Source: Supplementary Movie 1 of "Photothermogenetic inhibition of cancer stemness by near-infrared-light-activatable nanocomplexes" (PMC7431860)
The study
The authors build carbon nanohorn particles that turn near-infrared light into heat and carry an antibody against TRPV2, a heat-sensitive calcium channel. They test what laser heating of these particles does to cultured cancer cells with or without added TRPV2.

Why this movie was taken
It belongs to a set of live calcium recordings comparing cells with and without TRPV2 transfection and with and without particles. The supplement labels this one only as laser-induced U2OS cells (human osteosarcoma line), which means not transfected with TRPV2 and not pretreated with particles. Cells are loaded with the calcium dye Fluo-8 (green, brighter when calcium rises) and filmed by fluorescence microscopy in a single view. In these experiments a 1064-nm laser (0.7 W, about 97 mW per square mm) is applied to a spot for 1 s. The time of the pulse within the movie, the irradiated spot, the frame interval and the scale are not given; no clock or scale bar is visible in the first and last frames.

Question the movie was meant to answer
Does the calcium signal in these cells change around the laser pulse, and if so, when and where?

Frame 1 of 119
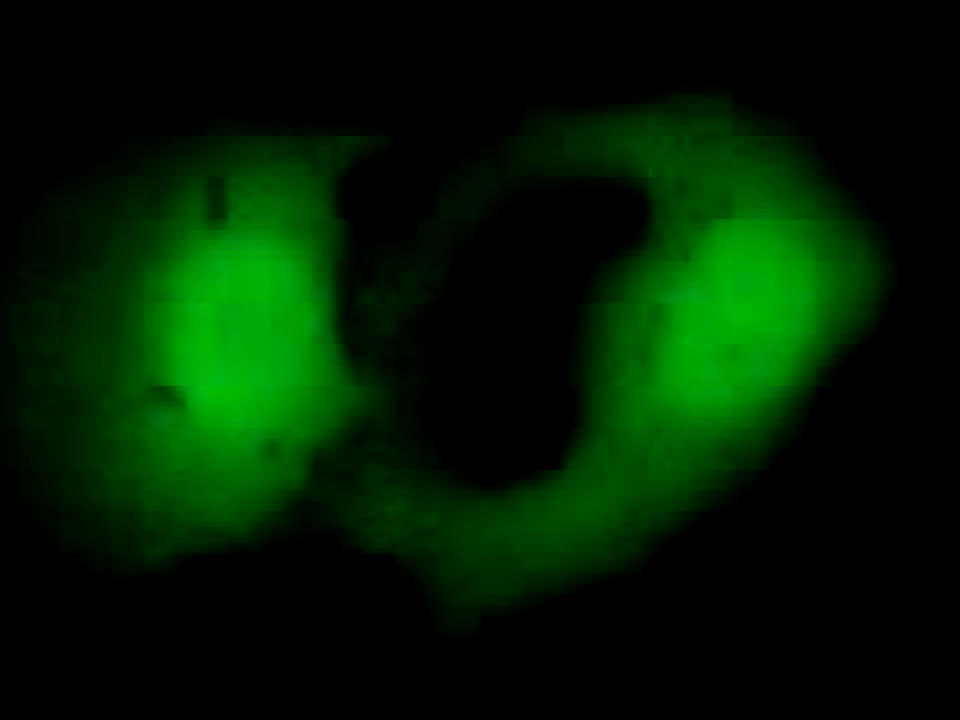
Two neighbouring U2OS cells are holding Fluo-8 in their cytoplasm, so the dye was retained and their membranes are probably intact. One is broadly spread; the other curves around a cell-free gap, its thin arms reaching toward its neighbour. Each is brightest in a rounded central region, probably the nucleus and the thick cytoplasm around it, and fades into the flatter margins. Because Fluo-8 is a single-wavelength dye, that gradient may reflect cell thickness and dye load as much as calcium.

Cells like these normally keep free cytosolic calcium near 100 nM, against millimolar levels outside, by pumping it out across the plasma membrane and into the endoplasmic reticulum. Opening a channel such as TRPV2, or releasing the ER store, would let calcium rise within seconds. TRPV2 typically needs strong heat, above about 50 °C. These cells lack both the added channel and the heat-producing nanohorns, so the movie tests whether the 1064-nm pulse alone disturbs calcium through native channels, stores or membrane damage.

The cells are probably at rest: neither shows a local hotspot or a wave front, and neither is obviously rounded or blebbing. One frame cannot establish the calcium level, so this is the baseline for later comparison.

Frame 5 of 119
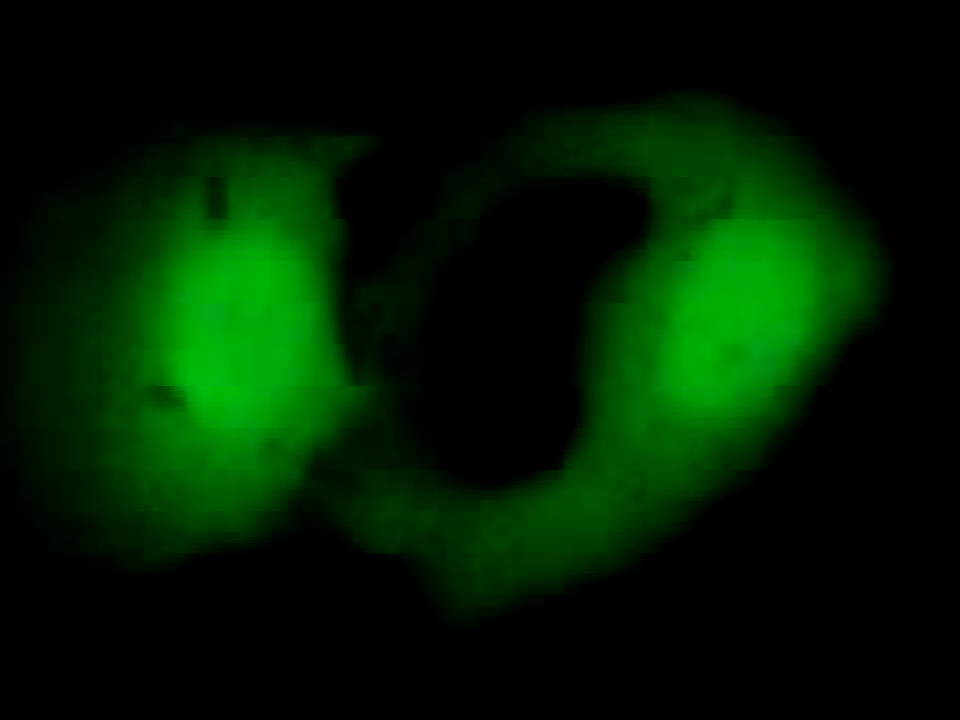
Both cells hold their calcium steady over these five frames: Fluo-8 brightness in the central regions and the arms stays about the same, with no spark, wave or change in outline. The faint differences in the thin margins are no larger than compression flicker. Influx through leak pathways is therefore probably being matched by the plasma-membrane and ER pumps, although a non-ratiometric dye can show only that calcium is stable, not how high it is.

The bright oval in each cell keeps its place and fairly distinct border, which strengthens the reading that it is largely the nucleus. Small ions and dye pass through nuclear pores, and Fluo-dyes often look brighter there than in cytoplasm crowded with organelles, so the oval need not mean raised nuclear calcium. Small dark patches beside it also persist, probably dye-excluding organelles or vacuoles.

Since the pulse time is unknown, this stability cannot yet be called resistance to the laser.

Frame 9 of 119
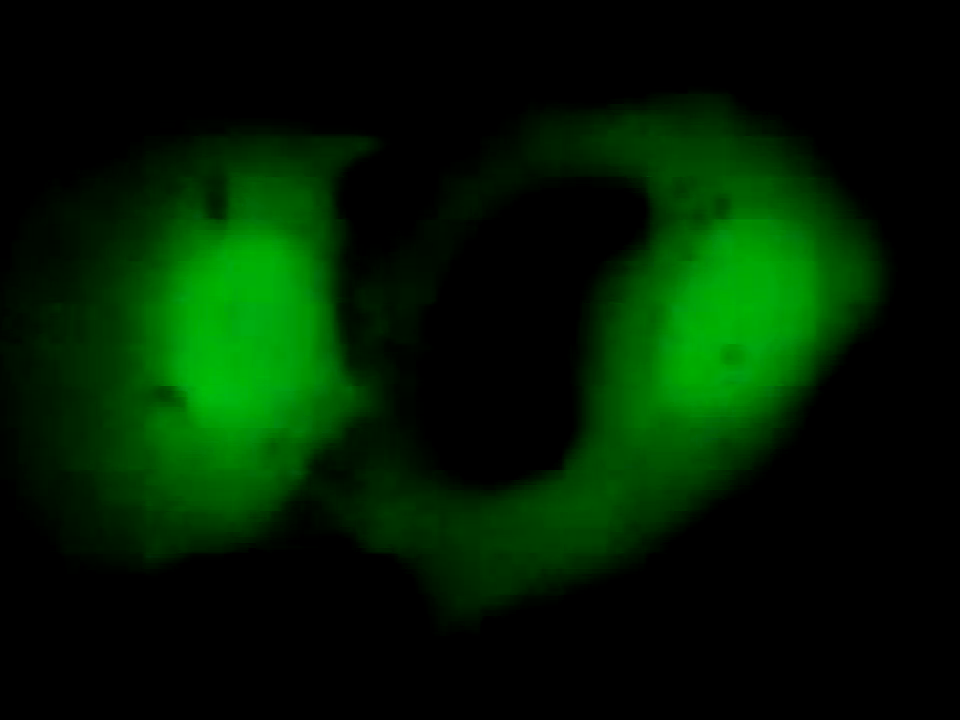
Both cells remain at rest: Fluo-8 brightness over the central ovals, arms and margins shows no sustained rise or fall from frame 5 to 9, and nothing spreads from one cell to the other. Calcium entry and removal are therefore probably still in balance, and neither cell shows dye loss or swelling that would suggest a torn membrane.

In the curved cell, a small dim spot stays fixed inside the bright oval. It is probably a nucleolus, a dense body that often excludes dye, which would fit the oval being the nucleus, although a vacuole lying above or below it would look similar. The cluster of small dark patches just outside the oval looks a little crisper, but this is within compression variation and is not evidence that vacuoles are forming.

The baseline now extends through frame 9, still with no sign of when the pulse falls.

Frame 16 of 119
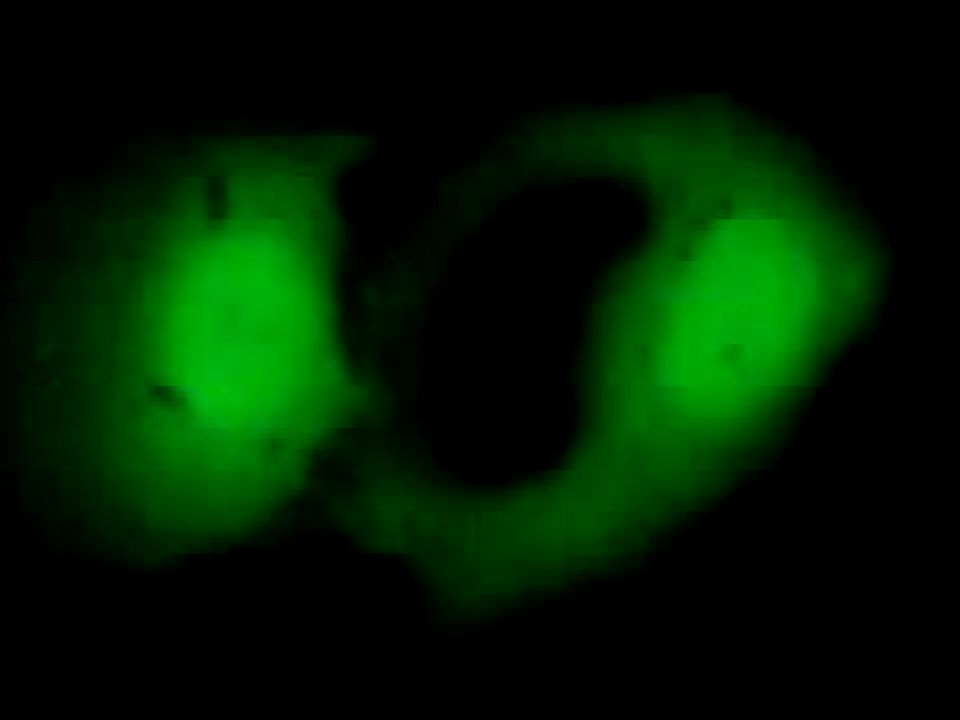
Neither cell mounts a calcium response between frames 9 and 16: Fluo-8 stays level in the central ovals, arms and margins, and no local rise or wave appears in any of the frames. The absence of steady drift is also informative. A progressive fall would suggest bleaching or dye leaking out, and a progressive rise would suggest that the imaging light was stressing the cells, so the baseline looks usable for judging a later change.

The broad cell shows a faint dim spot within its oval in several frames, probably a nucleolus like the one suggested in its neighbour, which modestly supports both ovals being nuclei. The dark patches beside the curved cell's oval change in crispness from frame to frame without consistent movement, so they do not show organelle transport or new vacuoles.

With no visible sign of the pulse, these frames may still precede it.

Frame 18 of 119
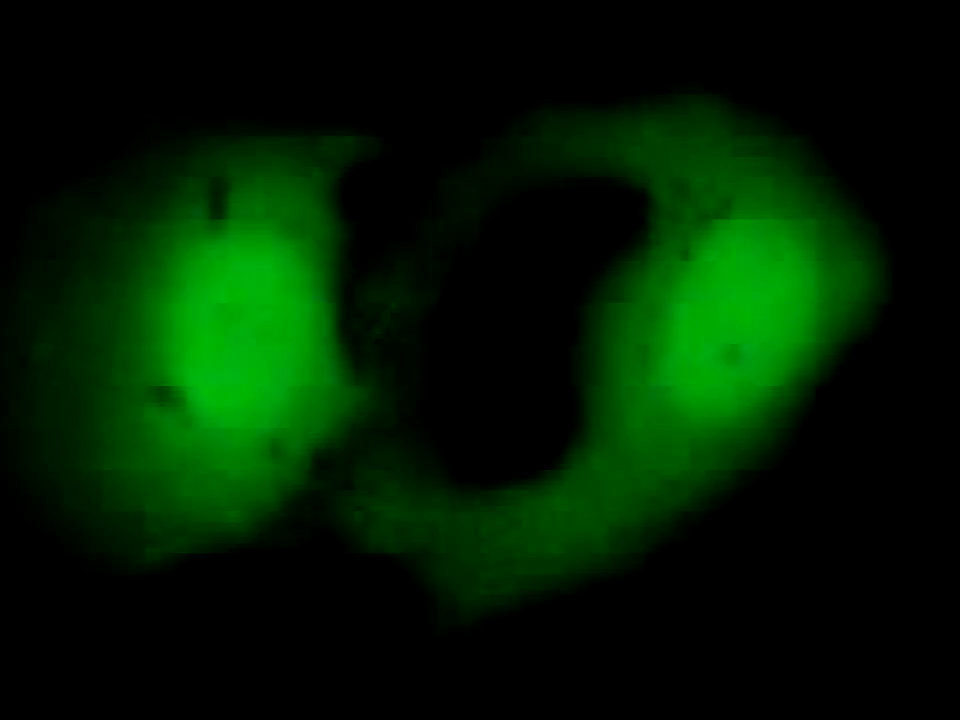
Both cells continue to hold cytosolic calcium steady: Fluo-8 in the central ovals and the arms stays at its earlier level through frame 18, with no local rise, wave or dye loss. Entry and pumping are therefore probably still balanced, and neither cell gives any sign that the pulse has reached it.

The small differences at frame 18, a smoother border around each oval and finer texture in the thin margins, appear in one step across both cells after almost no change at frame 17. That pattern fits a compression refresh better than calcium release, which would be expected to brighten the cytoplasm itself. The probable nucleoli and the dark, dye-poor patches keep their places, so neither nucleus has visibly shifted or swollen. The resting baseline now runs through frame 18, but it cannot yet tell us whether the laser alone affects these cells.

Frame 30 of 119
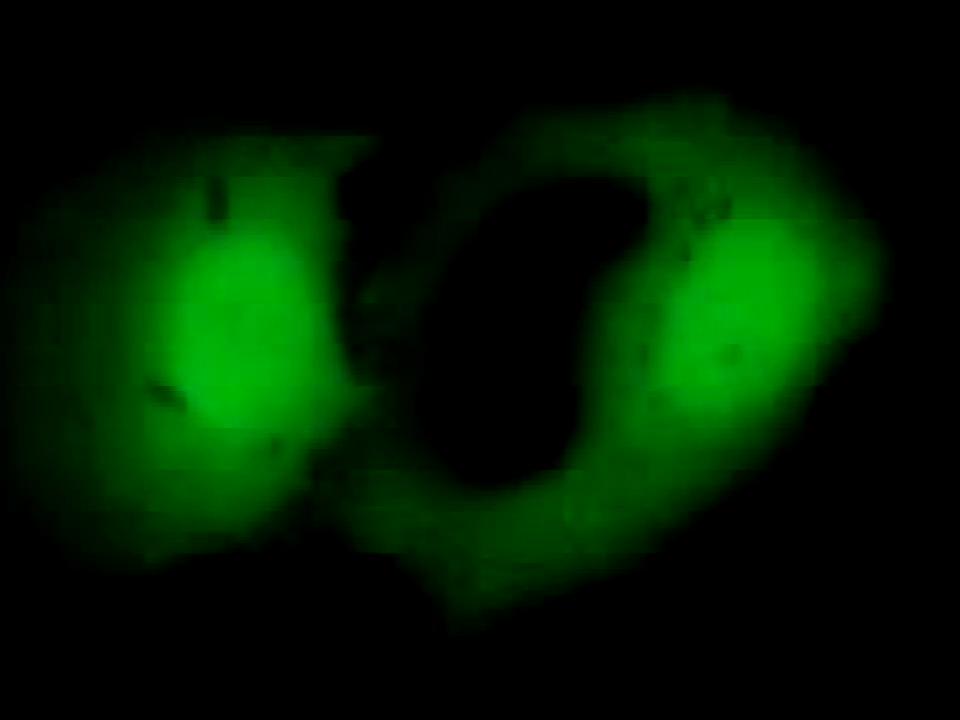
Both U2OS cells hold cytosolic calcium steady from frame 18 to 29: averaged over each cell, Fluo-8 stays within about 0.7% of its starting level, and no wave crosses either cell. At frame 30 both dim together by about 1%, a larger step than their earlier fluctuation. A calcium rise would brighten them, so this is not influx or store release, but one frame cannot show whether the dimming will last.

Some cultured cells show spontaneous calcium oscillations, driven by repeated IP3-triggered release and refilling of the ER. Neither cell shows that behaviour so far, so a later rise would be easier to separate from spontaneous activity, although the unknown frame interval limits how much quiet time this represents.

The curved cell's probable nucleolus stays in place, and the similar spot in the broad cell, though hard to see, is still darker than the rest of the oval. The slit-like dark patch beside the broad cell's oval sharpens and blurs back and forth without moving, which fits compression rather than organelle remodelling. Neither cell retracts, blebs or loses dye.

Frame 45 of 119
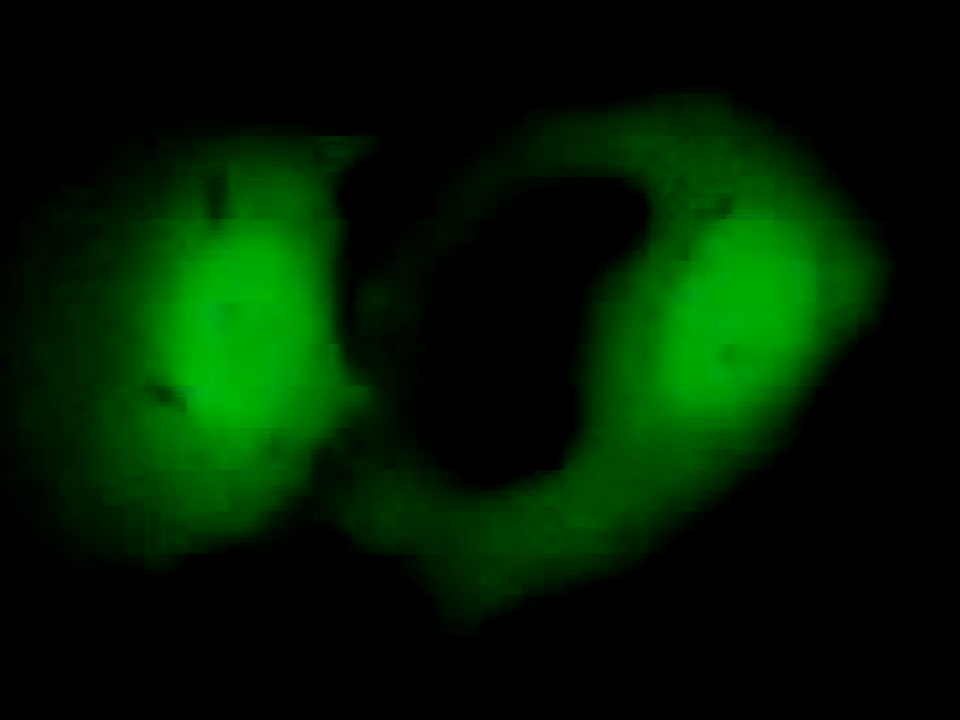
Both cells dim slightly and stay dim from frame 30 to 45: Fluo-8 falls together in the ovals, perinuclear cytoplasm and arms, and by about frame 36 each cell is nearly 2% below its starting level. The fall is several times the earlier fluctuation, starts nowhere in particular and brightens no region, so it is neither a calcium wave nor influx.

It may be the first sign of the laser. Warming dims many dyes: the related dye fluo-4, when calcium-saturated, loses about 15% of its brightness between 22 and 37 °C (PMC9371657). Slight heating of the whole field could therefore lower Fluo-8 in both cells without any change in calcium. That would be plausible here, because water absorbs 1064-nm light weakly and no nanohorns are present to add heat. Warming also tightens calcium binding, which pushes the signal the other way, so the size of the fall does not give a temperature. Faster pumping into the warmed ER, a focus shift or a lamp change could look similar.

The broad cell's dim spot is clearer at frame 45, so a nucleolus there remains possible but unproven.

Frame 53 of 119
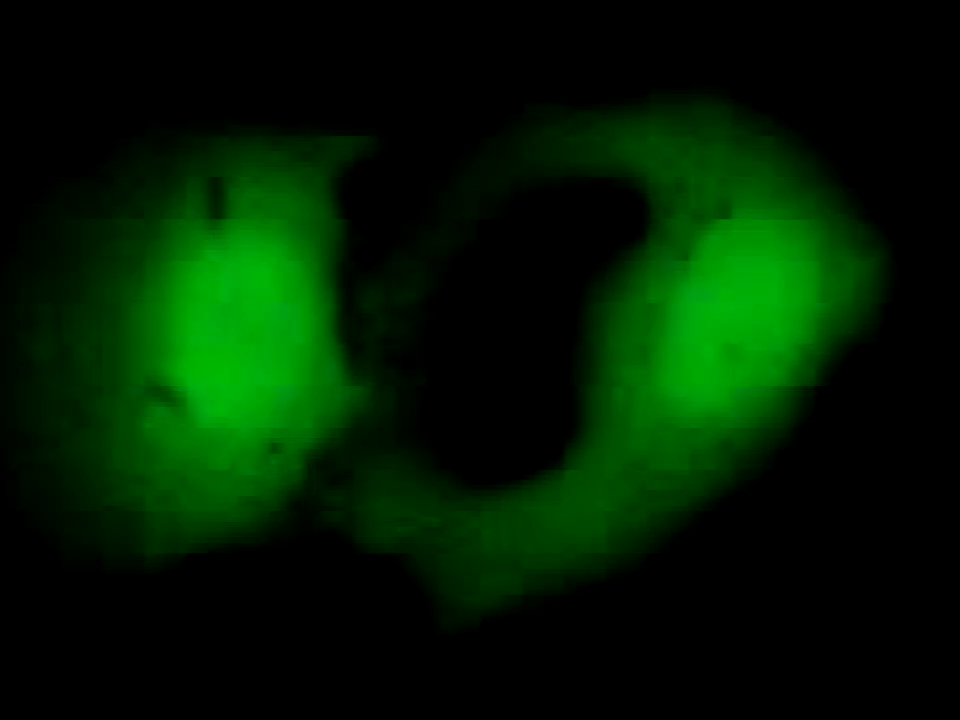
Both U2OS cells regain most of their lost brightness at frames 52 and 53: after holding about 2% low from frame 45, Fluo-8 climbs back to about 0.6% below the start in both cells together. The dim period has therefore lasted about 23 frames, with a brisk end. In the study's other U2OS laser recordings, cells that show no calcium rise also dim once for about 25 frames and then recover. The dip is thus probably the 1-s pulse warming the dye, although no marker in this movie confirms it. If so, the frames run at roughly 23 per second.

During the dip neither cell shows calcium entry. The thin arms are a useful place to look, because their large membrane area for little volume means that calcium entering through surface channels should raise the concentration there quickly. The curved cell's thicker arm dims and recovers with the rest instead of brightening, so there is no sign of sustained entry through native channels or a membrane tear.

A small dark spot in the broad cell's cytoplasm, below its oval, is sharper at frame 53 but was already present, so it is probably a dye-excluding vacuole or organelle rather than a new structure.

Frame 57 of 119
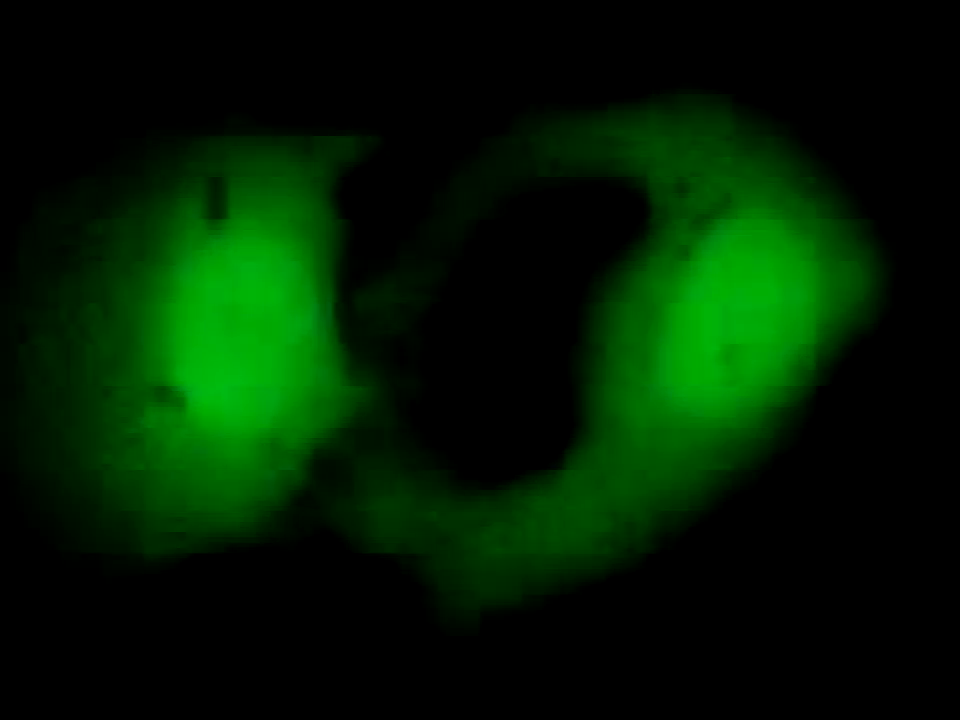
Both U2OS cells finish recovering from the dip between frames 53 and 57: Fluo-8 returns to within about 0.3% of its starting level in each cell and stops there. Full reversal favours a passive effect such as a warmed dye cooling again over bleaching, dye loss or lasting calcium removal. In some other cultured cells, recooling after a brief infrared heat pulse makes the ER release calcium (PMC9371657). Neither cell overshoots or starts a wave so far, though only a few frames have passed.

The curved cell's oval regains a smooth outline, and its probable nucleolus and the cluster of dark patches beside it become clearer, in the same places as in earlier notes. Their return in place fits recovered compression detail, so these are probably lasting dye-poor organelles or vacuoles, not new vacuoles formed by heat stress. The small dark spot below the broad cell's oval fades over the same frames without disappearing. Neither oval visibly swells or shrinks, so nothing suggests osmotic disturbance from a leaking membrane.

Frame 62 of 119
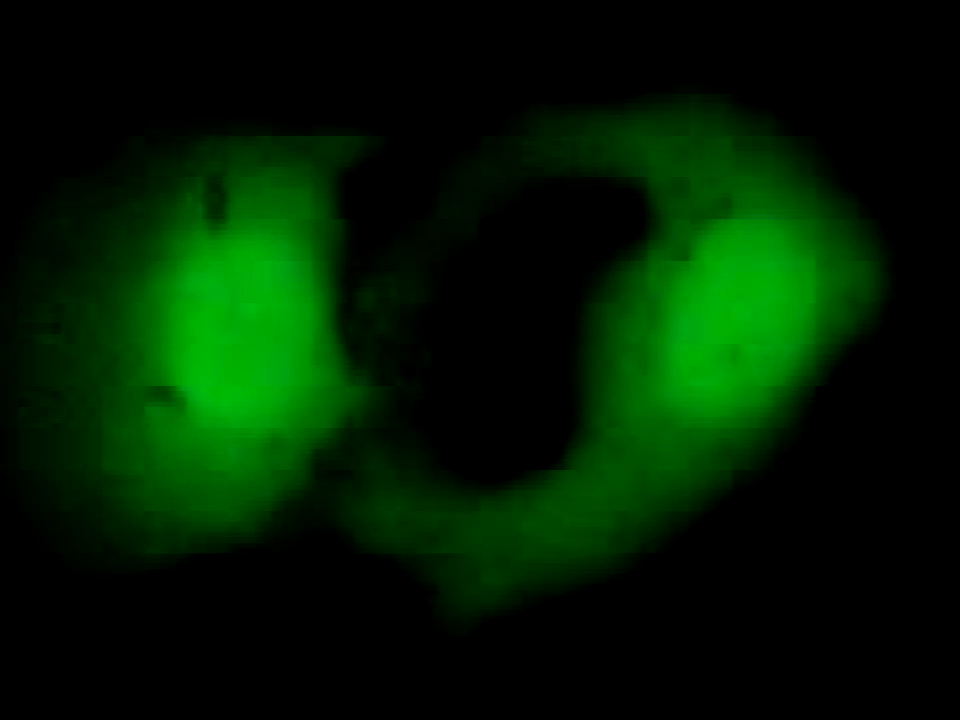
Neither U2OS cell mounts a calcium response from frame 57 to 62, as the movie passes its midpoint: Fluo-8 stays within about 0.6% of its starting level, and both cells keep their outlines. Calcium entry and removal therefore probably remain balanced after the dip, with no sustained influx or large store release.

A tiny brighter fleck inside the broad cell's oval at frame 62 is too faint and brief to call a calcium puff, the small local release made by clustered IP3 receptors on the ER. It neither spreads nor lifts the surrounding signal, and compression could produce it.

The small dark spot below that oval returns in the same place at frame 58 and stays visible through frame 61 before fading, so a lasting dye-poor organelle or vacuole is likely. If the dip was the pulse, no delayed calcium rise has followed it yet.

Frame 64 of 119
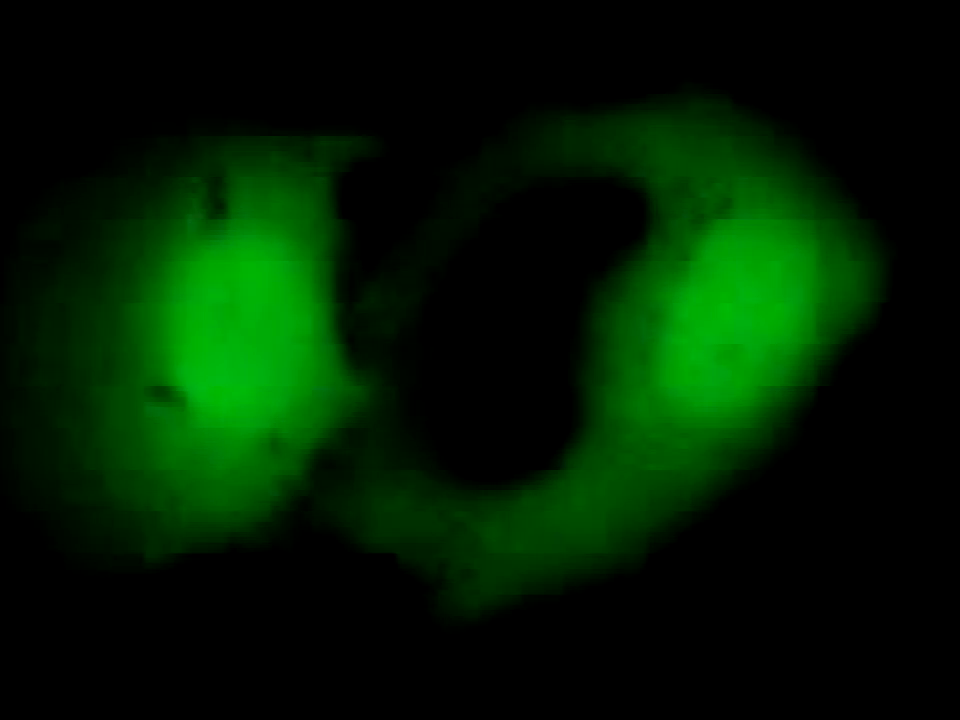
Both U2OS cells still hold cytosolic calcium steady from frame 62 to 64: Fluo-8 keeps its level in the ovals, perinuclear cytoplasm and arms, so influx and pumping probably remain balanced. Frame 63 practically repeats 62, so the one-step change in fine texture at frame 64 is simply the next recorded image. A calcium wave would be expected to brighten the cytoplasm and, unless very fast, to spread from a source; neither happens.

The curved cell's thin arm beside the gap looks smoother and more continuous at frame 64, without clear brightening or extension, so it shows neither calcium entry nor protrusion. The dark patch beside that cell's oval now appears as a cluster of small spots, probably several dye-poor vesicles or vacuoles, while its probable nucleolus looks more diffuse in the same place. The fleck in the broad cell's oval is no longer distinct, which further weakens a calcium-puff reading. No delayed rise follows the earlier dip.

